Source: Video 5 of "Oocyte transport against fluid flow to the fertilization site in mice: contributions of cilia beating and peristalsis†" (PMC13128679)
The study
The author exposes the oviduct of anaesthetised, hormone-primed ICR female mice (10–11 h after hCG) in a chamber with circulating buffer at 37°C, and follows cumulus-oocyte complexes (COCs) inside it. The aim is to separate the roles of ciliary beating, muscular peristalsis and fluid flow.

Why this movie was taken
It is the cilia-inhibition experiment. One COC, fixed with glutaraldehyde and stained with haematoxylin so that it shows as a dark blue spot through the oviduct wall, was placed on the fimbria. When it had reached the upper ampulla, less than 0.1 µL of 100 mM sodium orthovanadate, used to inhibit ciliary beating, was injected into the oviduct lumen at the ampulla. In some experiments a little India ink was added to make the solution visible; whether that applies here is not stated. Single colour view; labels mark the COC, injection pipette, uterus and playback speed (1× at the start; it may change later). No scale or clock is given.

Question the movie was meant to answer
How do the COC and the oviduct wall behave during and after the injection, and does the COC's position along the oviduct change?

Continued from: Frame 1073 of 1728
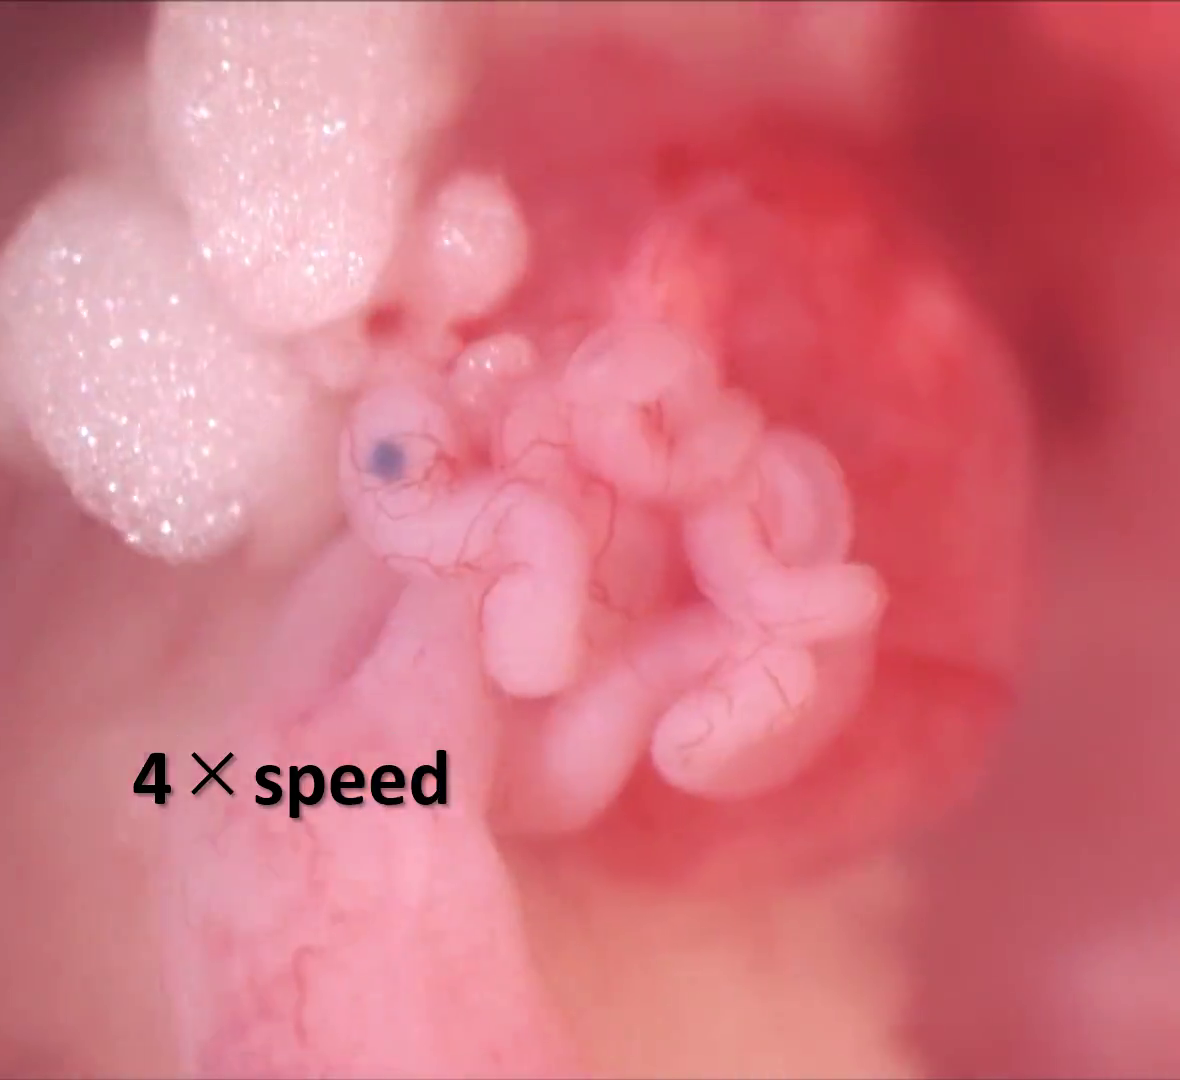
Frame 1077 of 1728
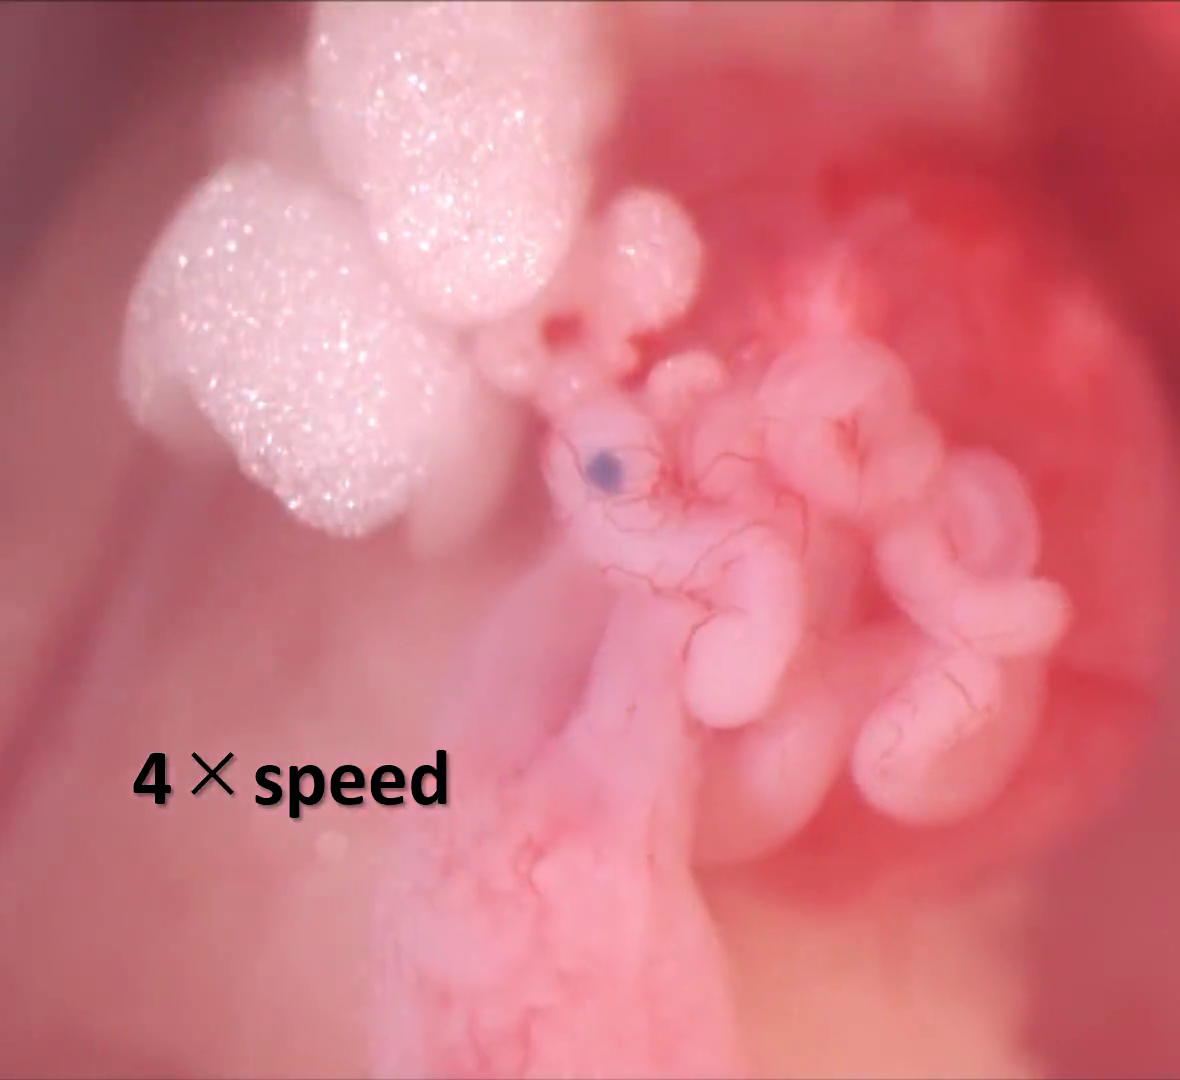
The uterine horn continues its return toward the upright posture within these few frames, carrying the oviduct with it. Fat, ovary, ampulla, isthmic coils and horn all move the same way and continue the motion of the preceding frames, so this is the same swing running on rather than a contraction of the oviduct. The blur on the fat shows that it is fast at this playback speed. Slightly unequal displacements show that the tissue rolls as it goes.

The COC stays in the upper ampullary loop but now lies nearer its middle, while vessels on the loop's ovarian side come into view. That pairing fits rotation of the loop rather than travel along the lumen. The lower ampullary limb curls a little more toward the horn and its inner vessels gather, but roll could explain this small change. No constriction travels along the tube.

The COC's retention still fits stalled cilia or adhesion, and an interval this brief cannot separate them.

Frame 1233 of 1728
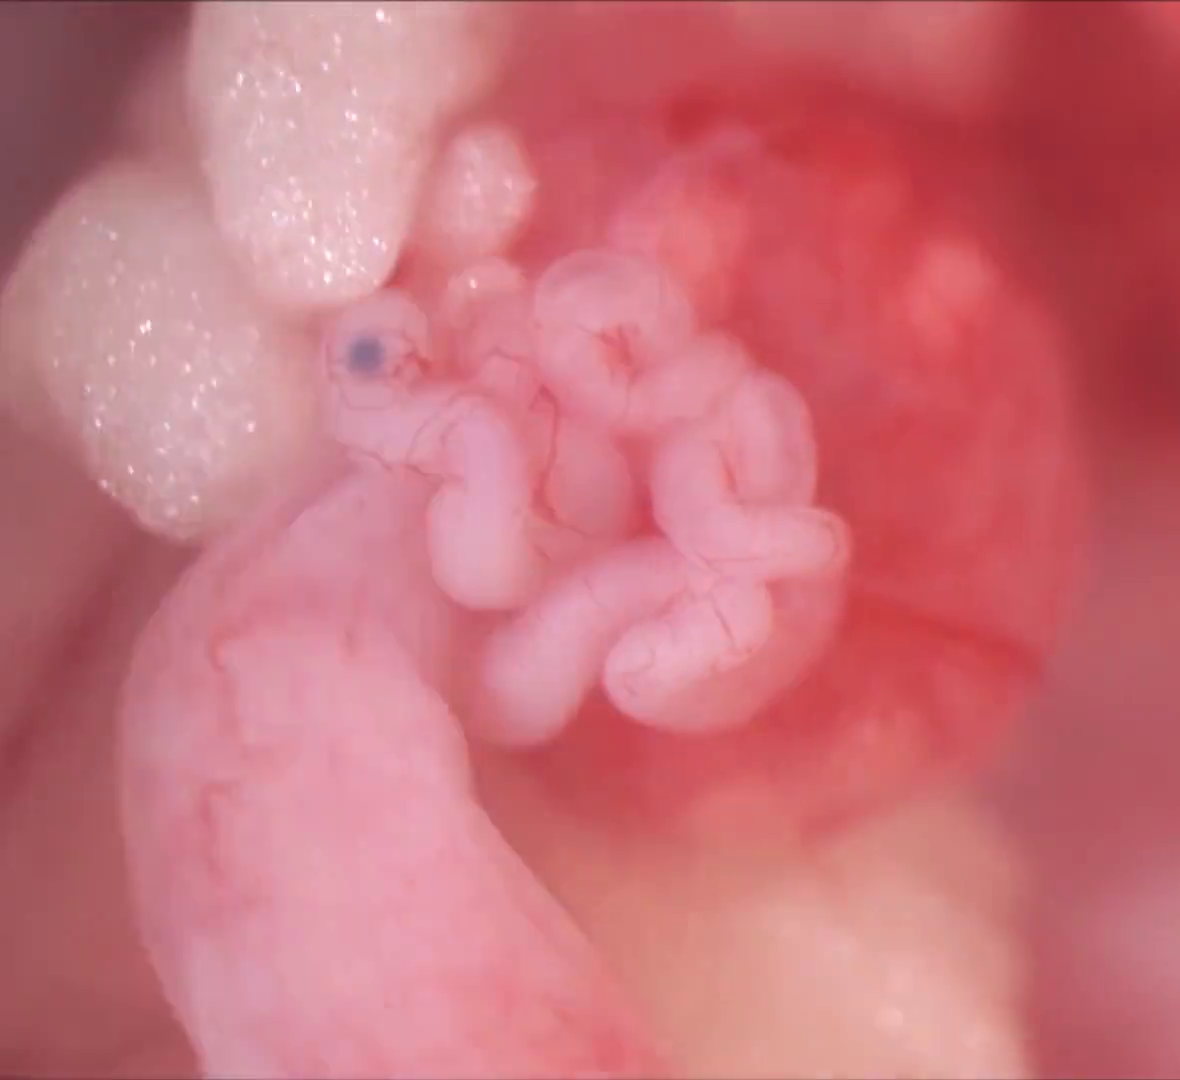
The lower ampulla keeps flexing lightly while the upper ampulla retains the COC. With the uterine horn upright for most of the interval, the hanging limb alternates between a curled and a straighter outline, its inner angle opening slightly at roughly 20-frame spacing. The amplitude is smaller than before, but the timing is close to that of the stronger bends earlier, so weak rhythmic smooth-muscle activity is the likelier reading than random sway. The isthmic coils keep their calibre, and no constriction travels along them.

From about frame 1222 the horn swings over again into an oblique, broader profile, the lower limb hangs straighter and the isthmic coils spread out. The passage is smooth and reaches the same pose as the earlier swings, with no instrument in view, so a recurrent uterine contraction or body movement explains it better than handling.

Before the swing, the COC keeps its place among the end loop's surface vessels, upstream of the bend. This longer retention, marked 4× for much of its length, makes a mere pause in transport less likely. It fits vanadate-stalled cilia, but adhesion would also hold the COC there.

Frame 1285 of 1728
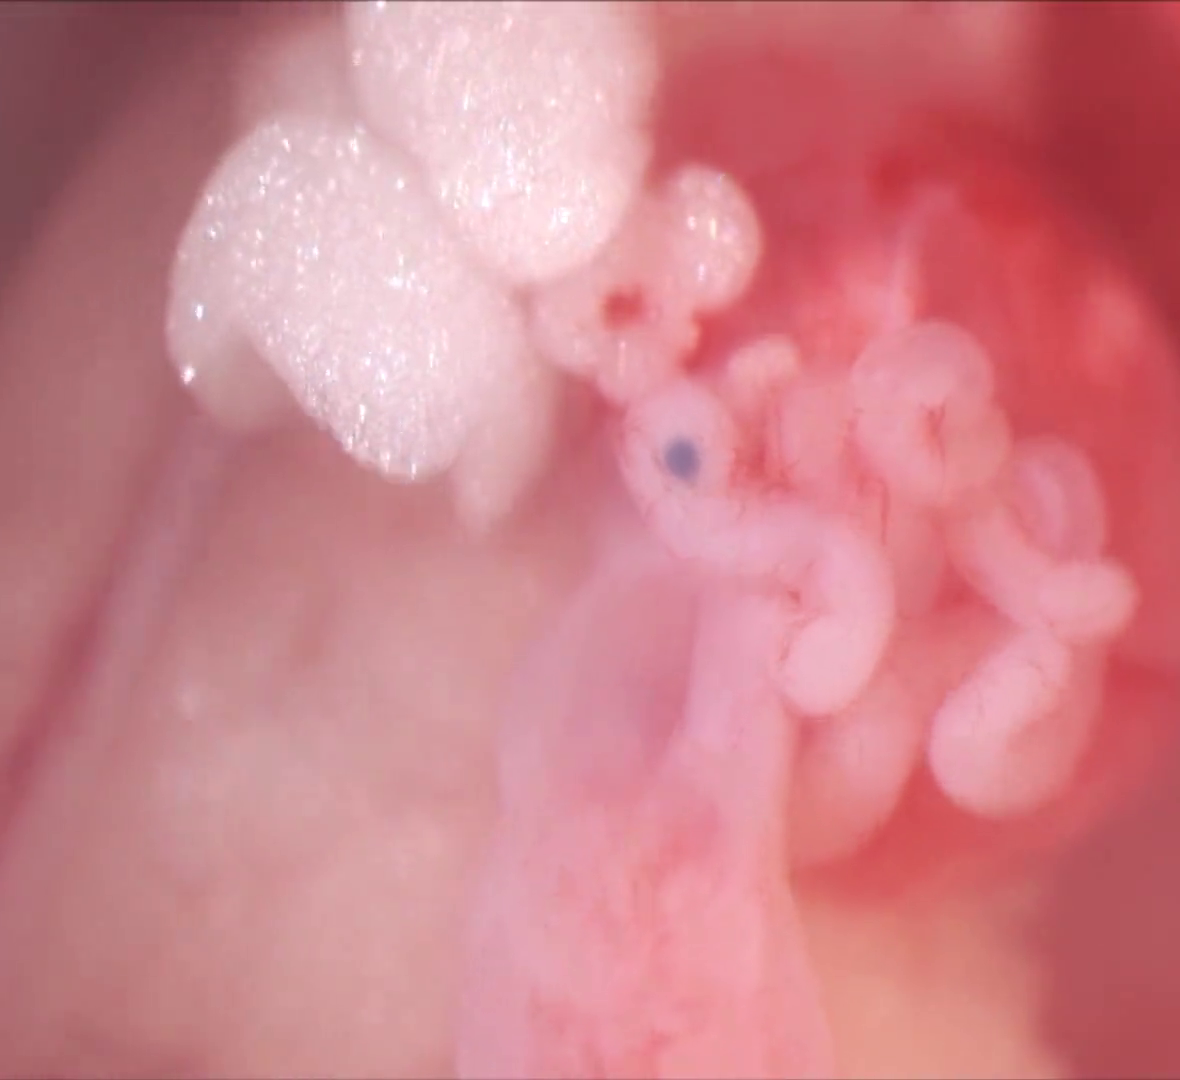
The uterine horn holds its oblique posture and then swings back upright, carrying oviduct and ovary with it; the upper ampulla still holds the COC. The horn stays over until about frame 1246, returns from about 1249, and is close to its former position by about 1276. The fat shows a different face on the way, so the tissue rolls. The movement is continuous and ends in the same pose as after the previous swing, which fits relaxation of the uterus or the animal settling better than handling.

The lower ampullary limb goes from hanging straight to hooking toward the horn, with its inner vessels gathered. Because this accompanies the horn's return, roll of the tube and a slackening mesosalpinx could produce it, so it adds little evidence for muscle in the ampulla itself. No constriction travels along the tube.

The segment between the COC and the bend now looks longer and the COC's loop less round, probably because both are seen less end-on. The COC has not visibly advanced. Its retention remains consistent with vanadate-stalled cilia, but adhesion to the mucosal folds is not excluded.

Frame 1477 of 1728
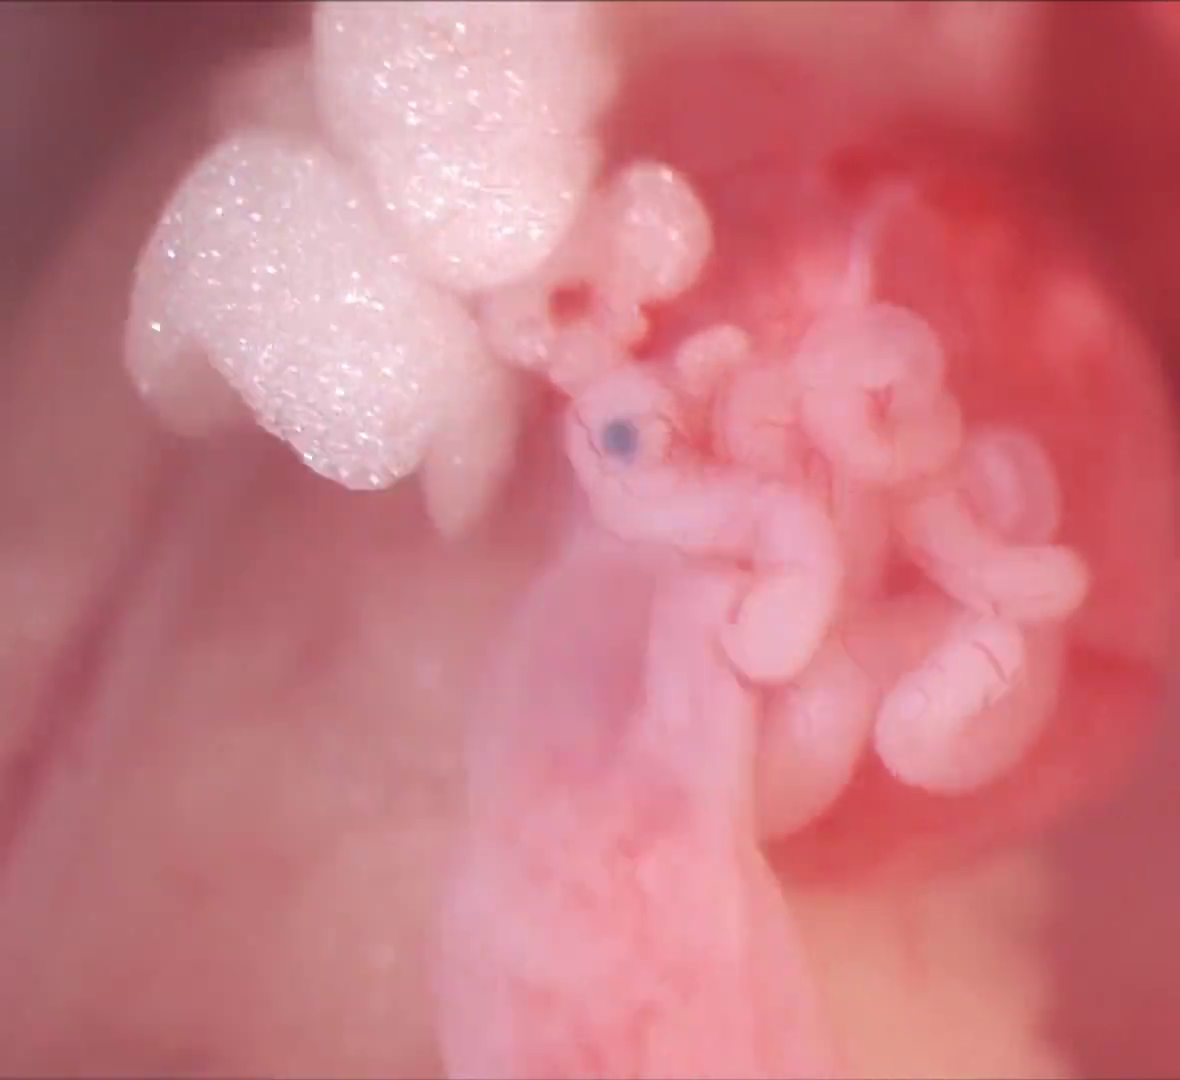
The lower ampulla beats steadily while the upper ampulla retains the COC. Its inner angle opens and closes about every 21 frames, some nine times, with the uterine horn upright throughout. The fat does not share this rhythm, so whole-tissue sway and breathing do not explain it; smooth muscle of the ampullary wall or mesosalpinx probably does. Each opening is accompanied by a small shift of the COC's whole loop, as though the bend tugs on the tube upstream. At the marked 4× speed the spacing equals about 84 real-speed frames, so the rhythm has hardly changed since soon after the injection.

The isthmic limb nearest the bend looks slimmer in some frames and broader in others. Contraction or roll of the coil could do this, and no constriction visibly travels along the tube. The shared movement in the last few frames is the start of another swing of the horn.

The COC moves with its loop and keeps its place among the surface vessels to within about a fifth of its own diameter. No clear rocking in the lumen can be claimed. Repeated beating without advance fits vanadate-stalled cilia, and adhesion is not excluded.

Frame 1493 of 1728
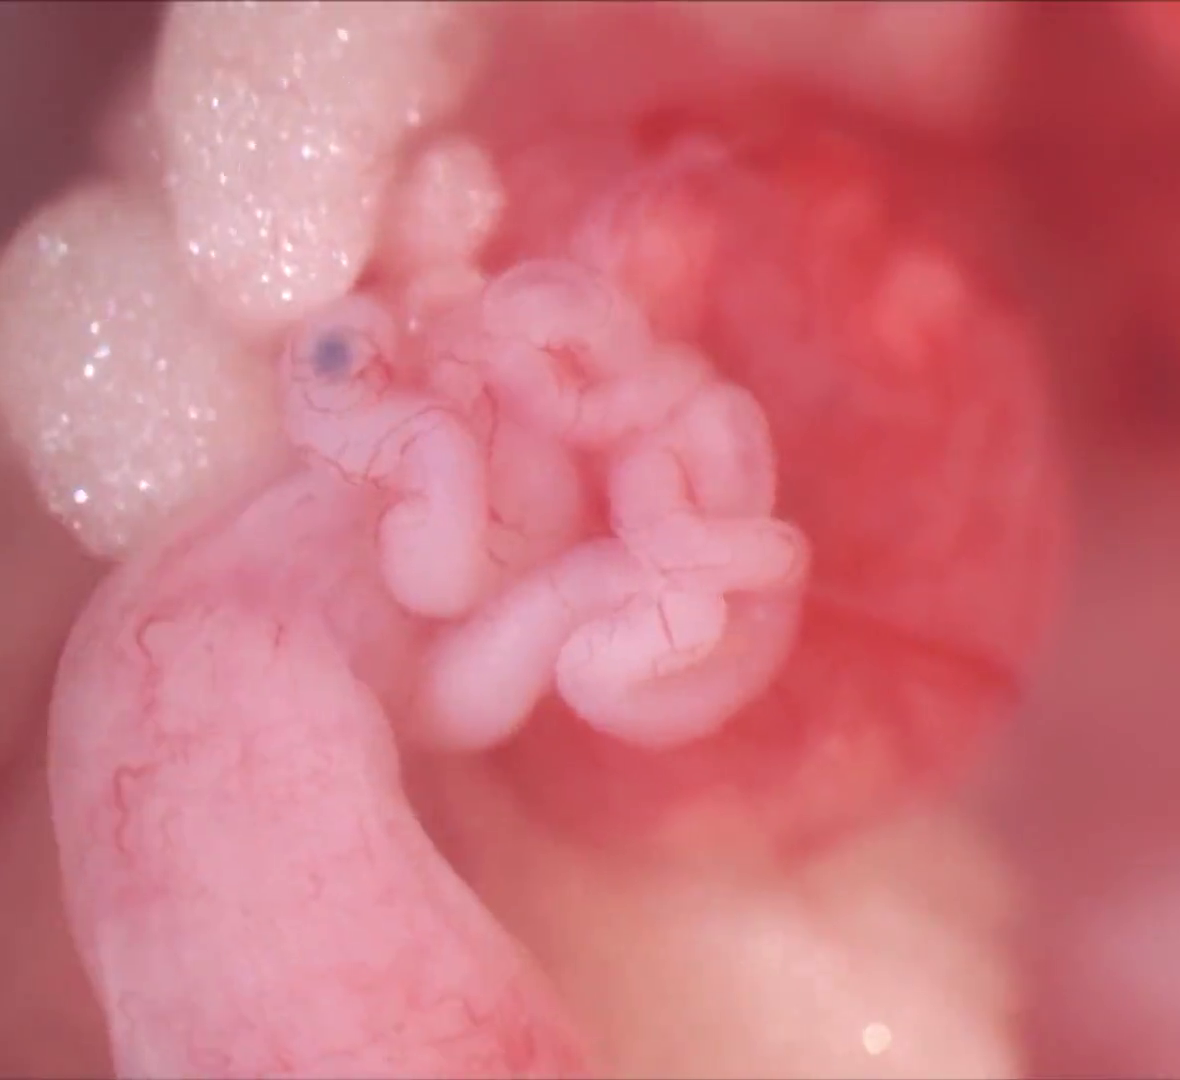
The uterine horn swings into an oblique, bowed posture in one quick movement, carrying the coil and fat with it, and then holds almost still. The oviduct and horn move much farther than the tissue around them, so a change of view alone cannot explain it. The horn has made the same excursion several times, once before the injection, each time reaching much the same pose with no forceps in view. Such a stereotyped, recurring movement suggests myometrial contraction pulling the coil through the uterotubal junction, or a movement of the animal, rather than handling. Since it also occurred before the injection, vanadate is not needed to cause it. The horn's broader profile may reflect bending or rotation.

The lower ampullary limb unhooks during the swing, then hangs with a slight inward curve. Because the timing coincides, this is probably passive tilt, and no constriction travels along the tube.

The upper ampulla still holds the COC beside the same vessels. Even this strong displacement gives it no visible advance, which fits vanadate-stalled cilia, although adhesion remains possible.

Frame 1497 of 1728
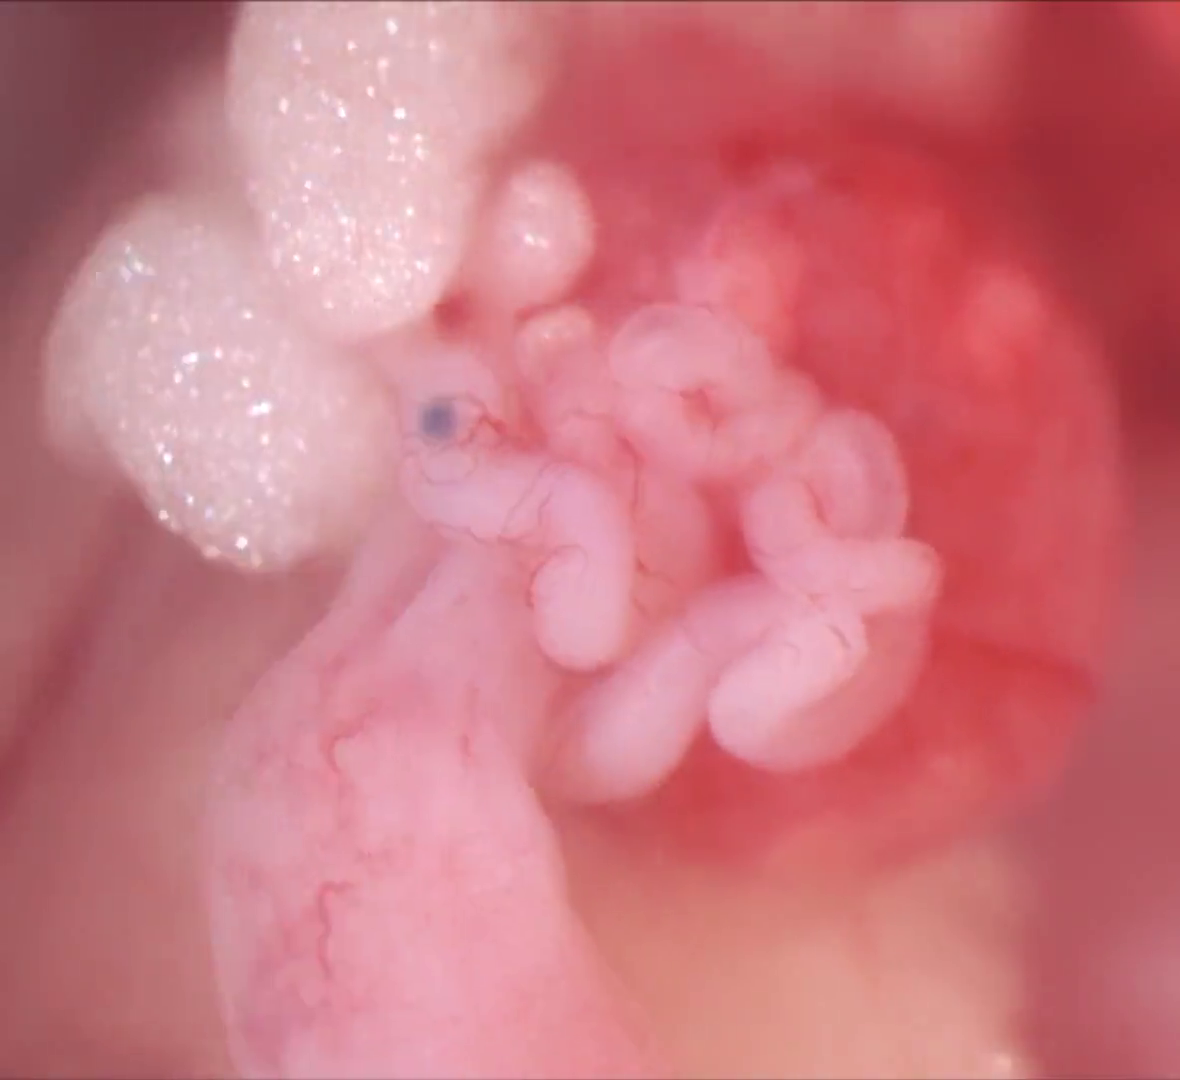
The uterine horn swings back out of its bowed posture, with the coil, ovary and fat following by smaller amounts while the far background stays still. The tissue itself has therefore moved, rather than the view. The horn's surface vessels move farther from the COC's loop and toward the middle of the visible face, and its end near the uterotubal junction looks longer and more tapered. Some roll and gentle stretching would explain this. Return soon after the outward swing suits myometrial contraction and release, but body movement or an unseen push is still possible, since the horn's middle keeps about the same width and no constriction ring appears.

The lower ampullary limb hooks toward the horn again as the horn returns. This part of its bending is probably passive, driven by horn position. It is distinct from the faster rhythm seen earlier, which ran for many cycles while the horn stayed upright.

The COC stays beside the same vessels in the upper loop, so it makes no visible advance; stalled cilia and adhesion remain equally compatible with this brief interval.

